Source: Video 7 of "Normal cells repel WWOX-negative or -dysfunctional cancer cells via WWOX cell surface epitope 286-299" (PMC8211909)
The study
The authors seed two cell populations in the two chambers of a culture insert, remove the insert to leave a cell-free gap of about 500 µm, and film both sides. They compare cells with functional WWOX, a tumour suppressor, with cells that lack it or carry a dysfunctional form, and ask whether WWOX affects how cells respond to each other.

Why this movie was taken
It is one of the pairings among human tongue squamous cell carcinoma lines (SCC4, SCC9, SCC15), which the authors list as expressing functional WWOX. SCC9 cells are on the left and SCC15 cells on the right, in DMEM-F12 medium with 2% serum at 37 °C and 5% CO2. It is a single grey transmitted-light view; no fluorescent marker is described. One picture was taken every 10 min. The printed clock has no unit; read as minutes, seconds and milliseconds, it runs from about 0 to 2880 min (48 h). Scale bar 200 µm.

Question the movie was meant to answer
How do the cells on each side move and behave over time when the two populations face each other across the gap?

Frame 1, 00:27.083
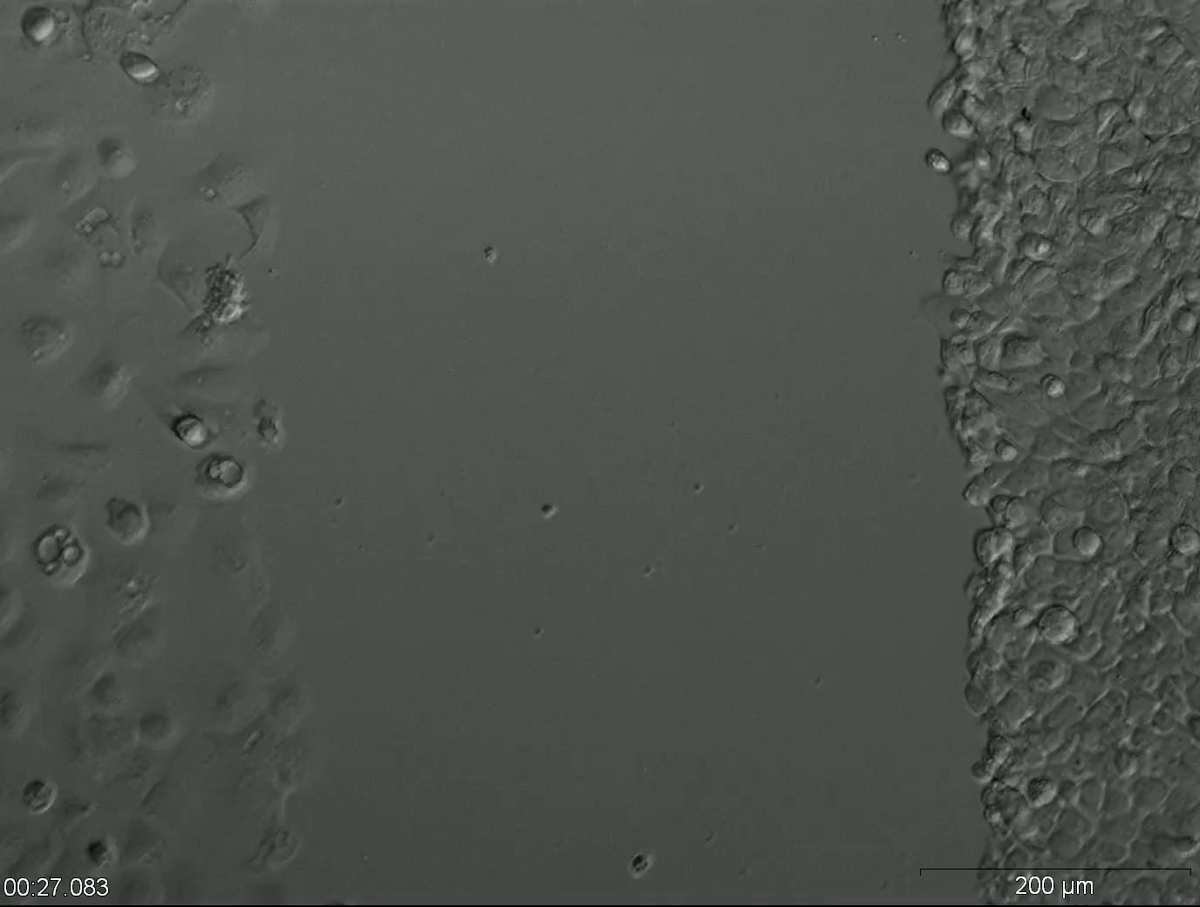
Two populations of human tongue carcinoma cells have just lost the barrier between them, and each now has a free edge facing about 500 µm of bare substrate. Both lines derive from squamous epithelium, whose cells normally hold together through cadherin junctions. In other epithelia, a free edge prompts border cells to extend actin-driven lamellipodia, grip the substrate through integrins and pull followers along, until contact with opposing cells restrains them. Both lines are listed as having functional WWOX, so the test is how two WWOX-competent populations advance, and whether either changes its behaviour as the other nears.

At the start, they are organised very differently. The SCC15 cells form a crowded cobblestone sheet of small, tightly apposed cells, with a steep margin still following the insert wall. Most of its border cells are rounded and bulging, but one has already spread a faint, thin lamella into the gap, so migration is barely starting. The SCC9 cells are broad and so flat that they give little contrast, and their margin is looser. Several rounded or vacuolated cells among them are probably stressed, dying or poorly attached. The round cells in the SCC15 sheet could be dividing or loosely attached; one frame cannot tell. Neither population has yet crossed the gap.

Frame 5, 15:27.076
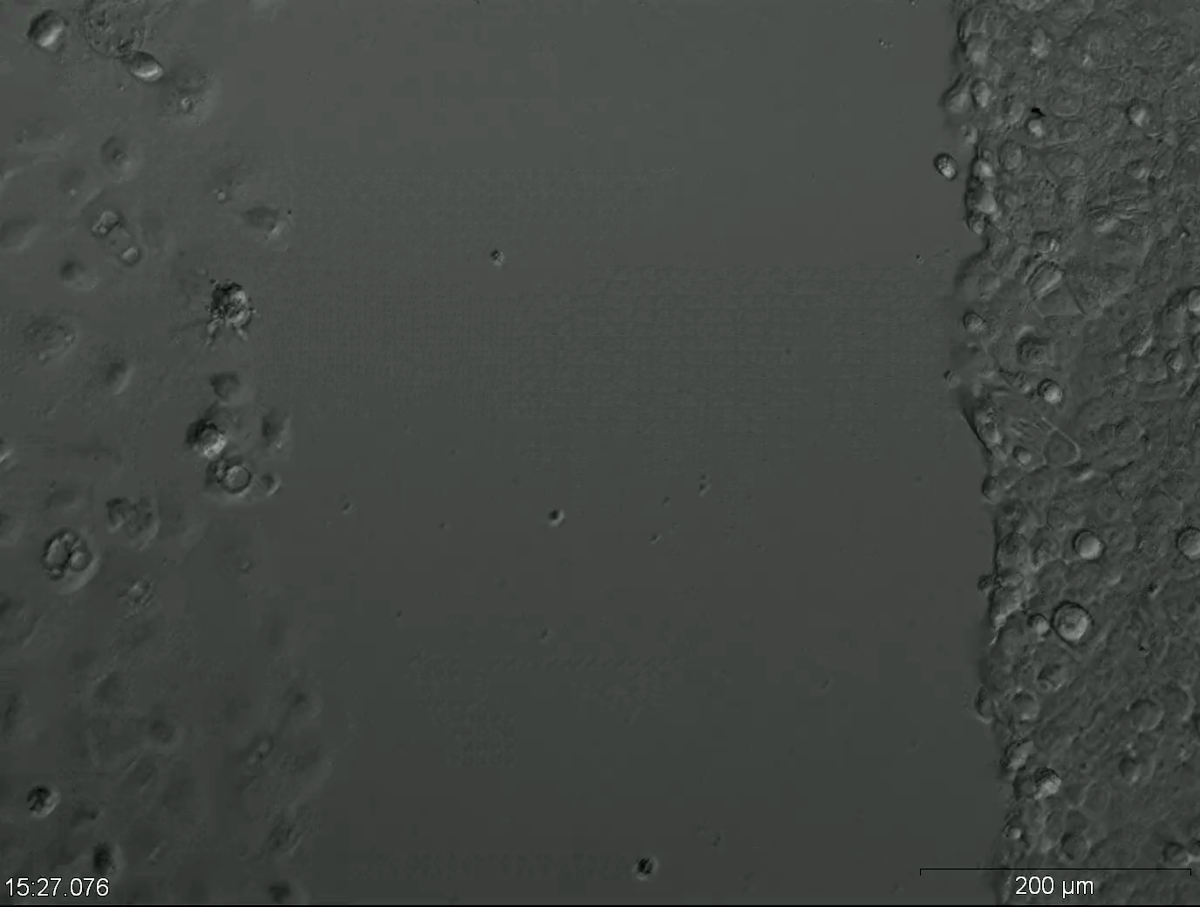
The SCC15 sheet is relaxing from its packed state into a flatter epithelium before it advances. Within about 15 min, many bulging cells have lost their steep profiles and broad, low cells occupy more of the interior. Round cells deeper in the sheet stay sharply outlined, so a focus change alone is unlikely. The ragged border has become smoother and, allowing for stage drift, has pulled back slightly, with a short taut edge in one place. Removing the insert probably freed these cells to spread, while actomyosin tension drew the margin inward. A cortical actin cable could produce the taut edge, but actin is not labelled. Faint lamellae protrude near it, so protrusion and tension coexist.

The SCC9 front barely moves. One angular border cell has drawn in, and the granular cell nearby has compacted, leaving thin projections like retraction fibres. Both suggest weakened adhesion or stress. The populations remain too far apart for contact to explain either response.

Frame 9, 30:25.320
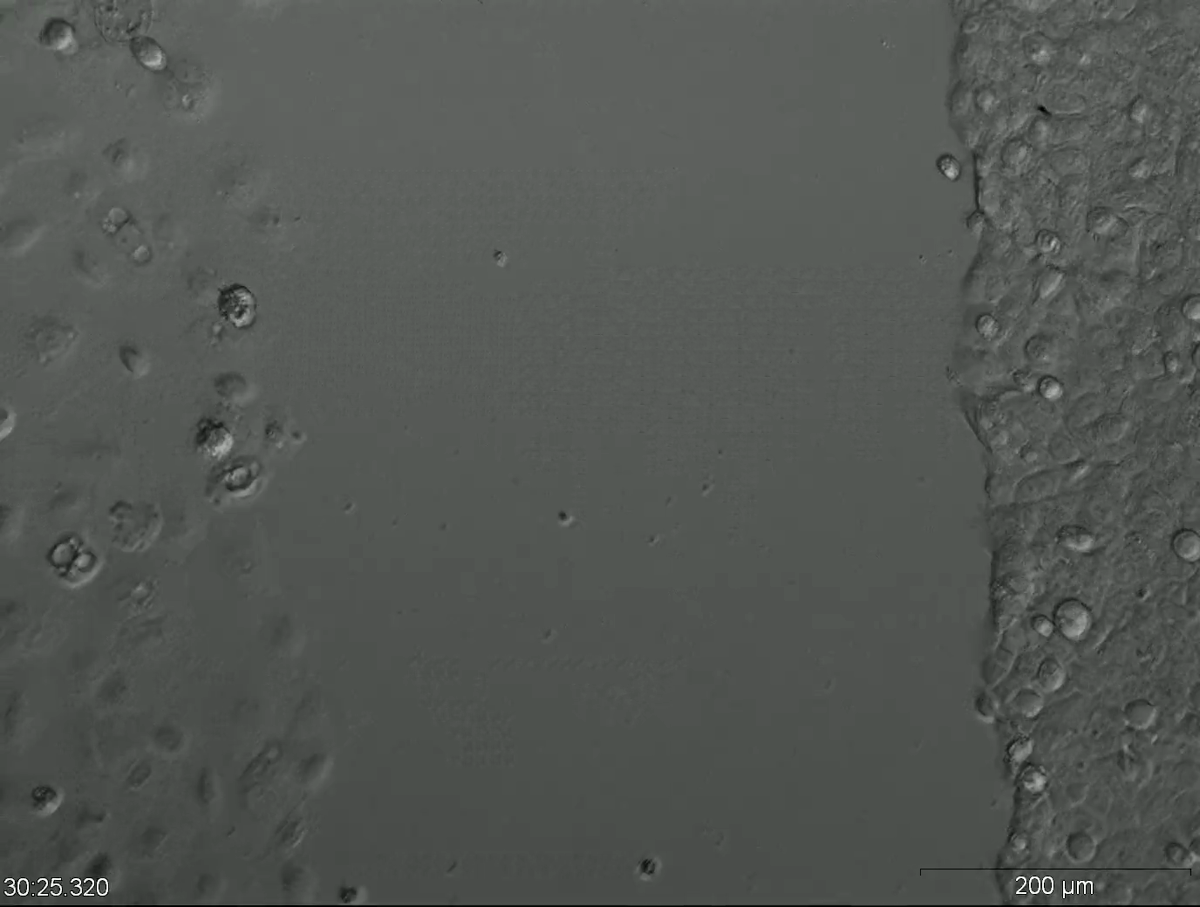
The SCC15 sheet is still settling into a continuous epithelium rather than invading the gap. More border cells have flattened against their neighbours, so the margin is smoother, and a second short taut edge now spans a concave stretch higher up the front. This fits tension being shared between joined border cells, probably through actomyosin, while a few faint lamellae persist. The front has made no clear net advance. Cells behind it are rearranging: a broad, sharply outlined cell has lost its shape, and an elongated profile lies nearby. One round cell has become oval, perhaps respreading or beginning to divide, while the largest stays round.

Several SCC9 cells near the margin look worse. The granular one has lost its thin projections and rounded up, supporting loss of adhesion, and a lower neighbour has shrunk beside small fragments, probably from blebbing or death. The angular cell now looks fainter and lower, so its earlier drawing-in need not have meant stress. The flat SCC9 cells hold their position.

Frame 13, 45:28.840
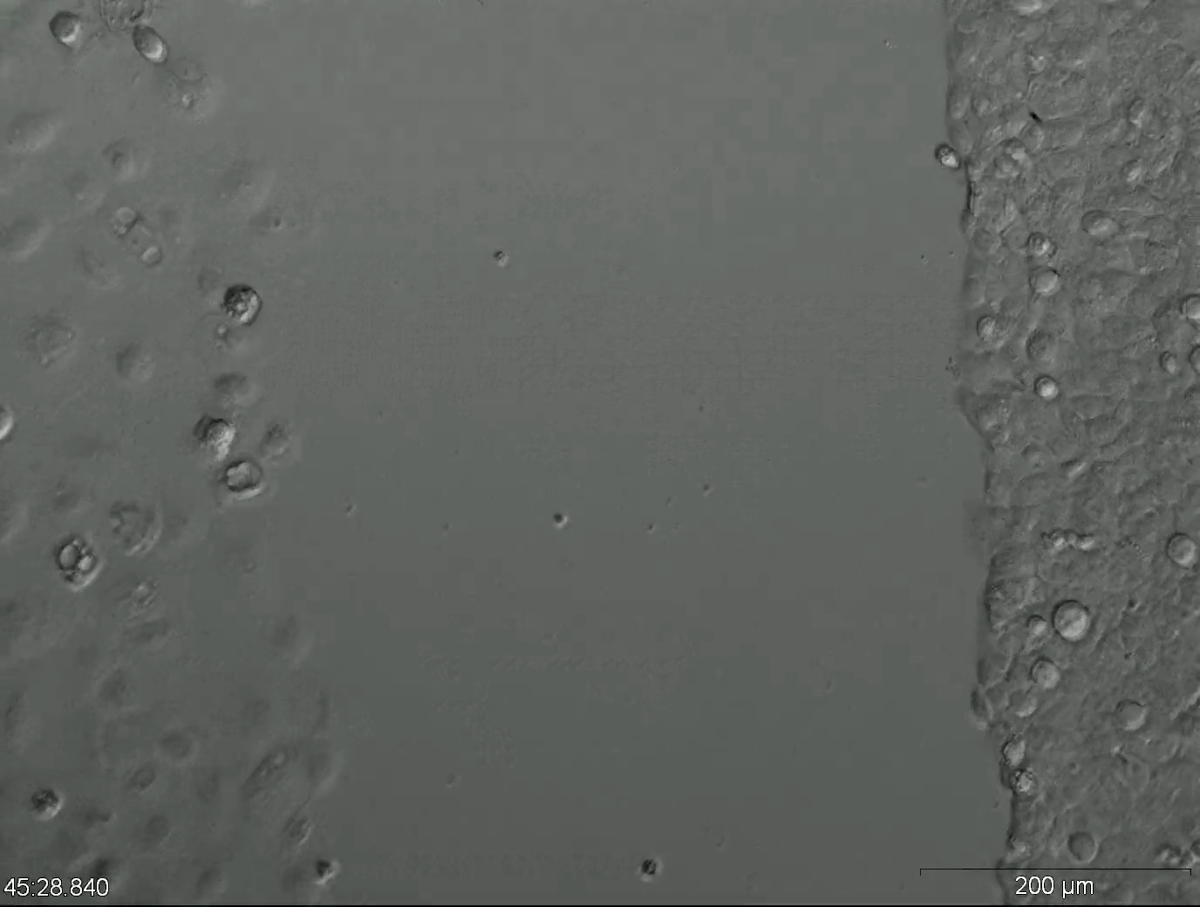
The SCC15 sheet has begun to move from settling into advancing. Debris in the gap stays nearly still, while the upper margin and several cells behind it shift a few micrometres toward SCC9, so this is movement of joined cells more than drift. One stretch midway down the front has extended a broad, faint lamella roughly 15 µm beyond the thicker cell bodies, probably driven by actin. One of the two taut edges has softened as border cells spread there, suggesting protrusion is locally overcoming tension; the upper one persists.

The SCC15 cell that had become oval is now a row of small beads. This could be blebbing during death, or during division or respreading; two clear daughters are not visible.

SCC9 still makes little clear advance. The lower neighbour I suspected of dying is broader and its fragments are no longer visible, which weakens that reading, while a nearby vacuolated cell has rounded up.

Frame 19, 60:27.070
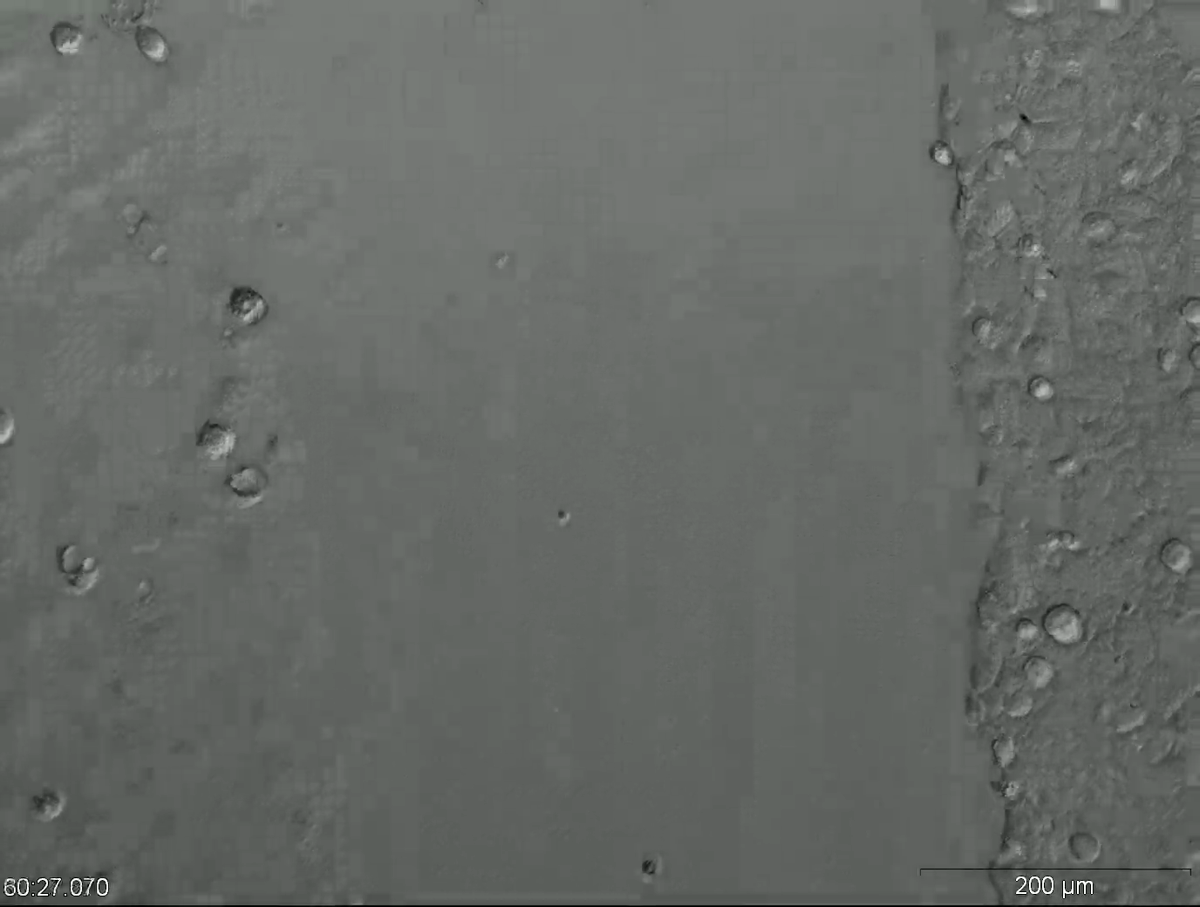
The SCC15 sheet keeps advancing as a joined group. Along the upper and lower margin, thick border structures have moved roughly 5–8 µm toward SCC9, while debris in the gap stays within about 3 µm and shifts slightly the other way. Several round cells in the sheet, including the largest, travel the same way by about 4–6 µm, but some deeper ones barely move. Such uneven motion fits border cells pulling followers through cell junctions, with slack taken up further back. The upper taut edge moves forward too, so edge tension does not prevent advance.

The beaded SCC15 cell is still beaded without clear daughters, making death more likely than division. Two round cells nearer the front have lost their smooth outlines, but whether they are respreading or blebbing is unclear.

The rounded SCC9 cells shift no more than the debris, apart from one vacuolated cell that has changed shape. The flat SCC9 cells fade because image detail is lost, so their disappearance is not evidence of retreat or death.

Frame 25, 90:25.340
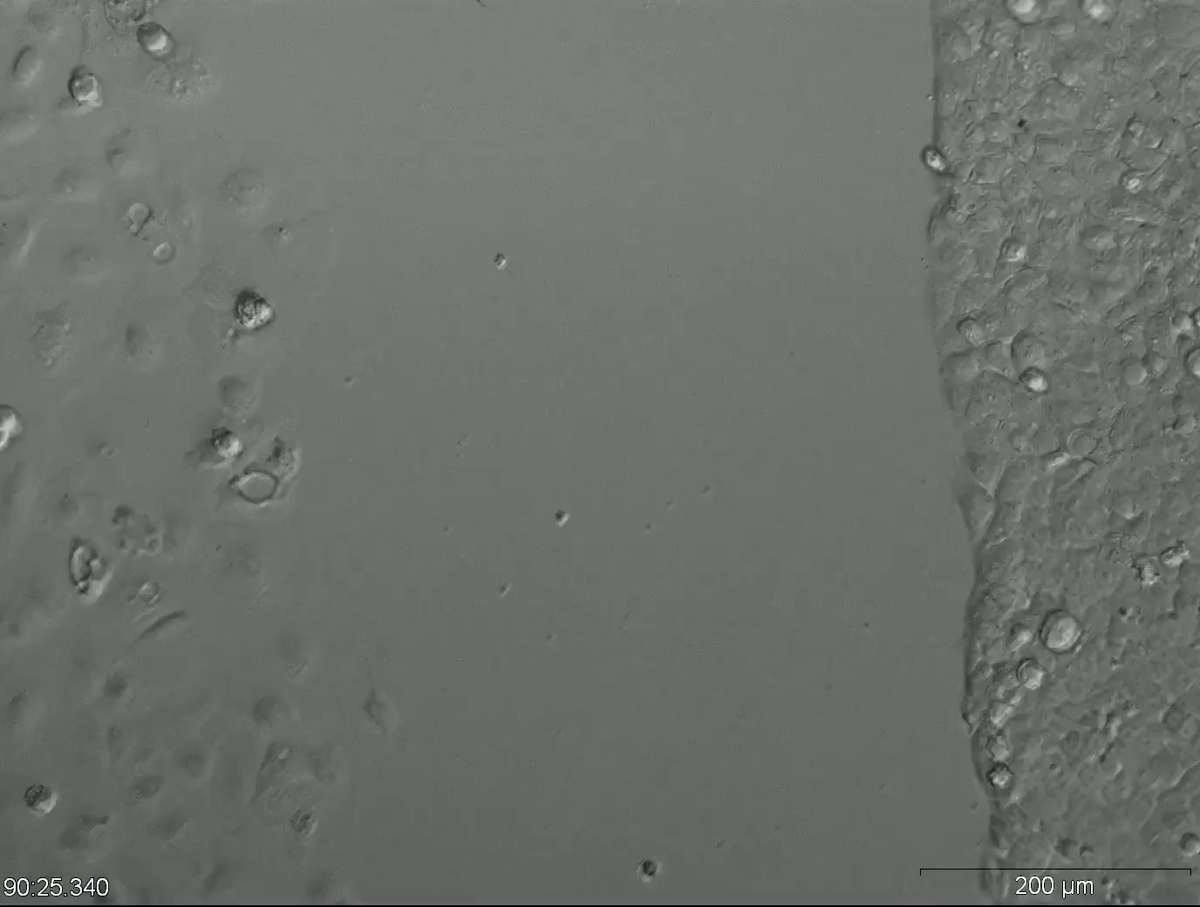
SCC15 still advances as a joined epithelium, while SCC9 contributes only single cells. Along the SCC15 margin, thick cell bodies shift roughly 4-10 µm toward SCC9 while gap debris moves about 2 µm, and a smooth, thin lamellar fringe lies ahead of the upper stretch. Deeper cells mostly move less, so the border probably still pulls its followers. Sharper image detail exaggerates the apparent gain in fringe and cell outlines.

The flat SCC9 cells are confirmed as still attached and spread. One of them now sits alone roughly 40 µm beyond the rest of its margin, on substrate that was bare at 45 min, so it has probably crawled out by itself; image detail was too poor at 60 min to time the move. Several rounded SCC9 cells near the edge creep about 6 µm toward SCC15; another, further back, travels some 35 µm along the population, probably loosely held.

Low in the SCC15 sheet, one round cell has been replaced by two smaller adjacent bodies, suggesting division; another now appears as two blebbed bodies, either dividing or dying. The beaded cell has vanished without visible fragments, so my preference for death is weaker. Contact remains far off.

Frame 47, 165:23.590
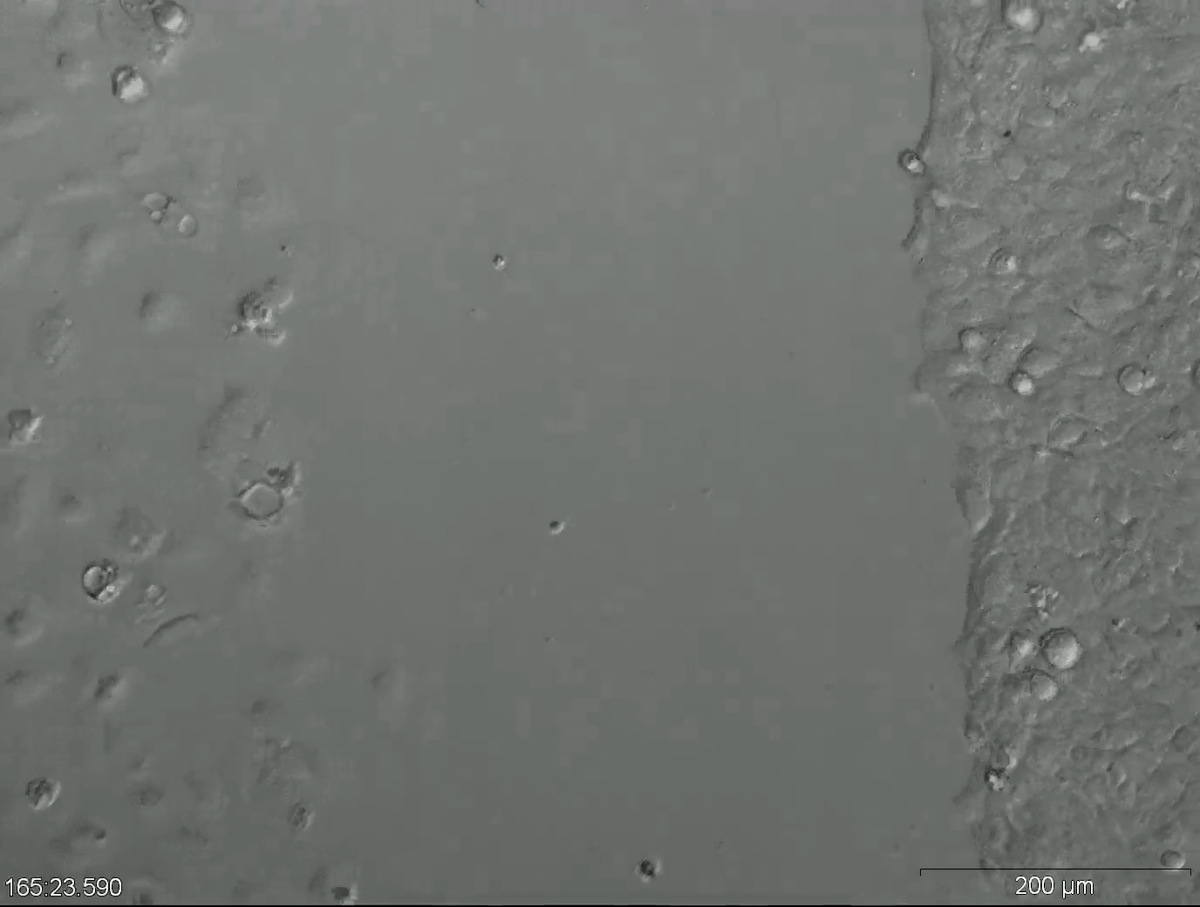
The SCC15 epithelium now advances unevenly. Its upper half moves about 15-20 µm further into the gap, roughly 14 µm/h and fairly steadily, while debris barely moves; the lower half gains only a few micrometres. Narrow thickened protrusions now interrupt the smoother upper margin, so a few border cells may be becoming leaders. Several cells behind them shift about 8-10 µm the same way, consistent with junctional pulling, but the largest round cell travels mainly along the sheet, so followers are not drawn uniformly.

Above that cell, a previously flat SCC15 cell rounds up, then breaks into blebs. This could be death or division. The earlier blebbed pair has merged into the sheet without obvious fragments, favouring division and respreading for that pair.

SCC9 shows no clear collective advance. One rounded cell moves about 30 µm, mostly late, probably while weakly attached; the granular cell becomes irregular and lobed. Another rounded cell disappears where a broad, flat cell is now visible, perhaps by respreading, though detachment remains possible.

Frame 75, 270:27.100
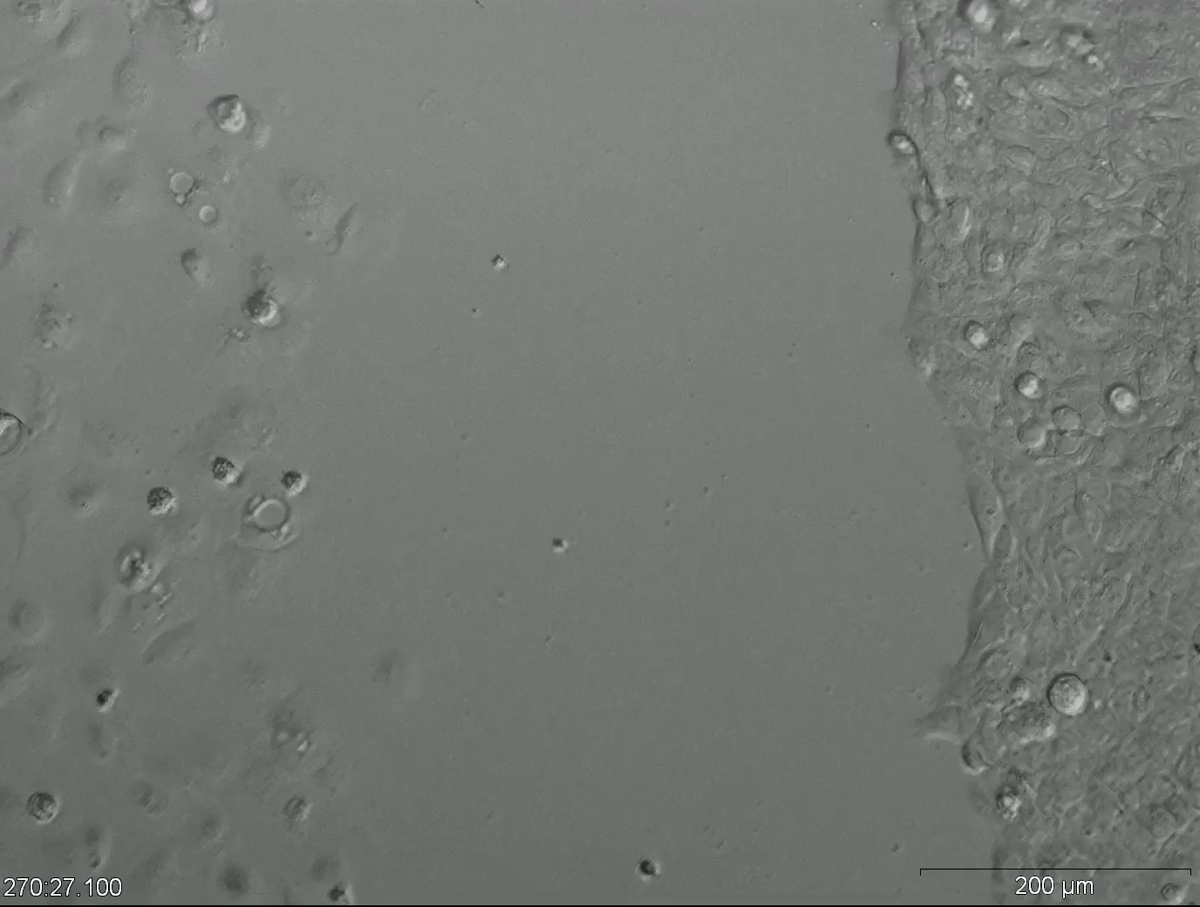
The SCC15 epithelium advances by local leading and stalling rather than as a straight front. Its upper stretch gains up to about 25 µm, while the middle makes no gain and becomes concave, with a spindle-shaped border cell lying along it, probably stretched by shared edge tension. Lower down, one pointed lamella withdraws, then a neighbouring stretch extends another about 30 µm, mostly in the last 45 min, suggesting leadership is temporary. The largest round cell again slides along the sheet. The blebbing SCC15 cell disappears from view without clear daughters, so its fate is unresolved.

SCC9 behaves as individuals. One rounded cell travels about 75 µm toward the gap, at roughly 45 µm/h, while most gap debris stays still; this persistence favours active crawling, perhaps on a thin lamella, over the loose drifting I suggested for such cells. It crosses its own population and stays behind the flat border cells. The flat cell that stands alone ahead of the margin holds its place. Several others near the margin contract into small, dark, blebbed bodies, probably dying or detaching, although some could be dividing. The populations remain roughly 400 µm apart, so contact cannot explain either behaviour.

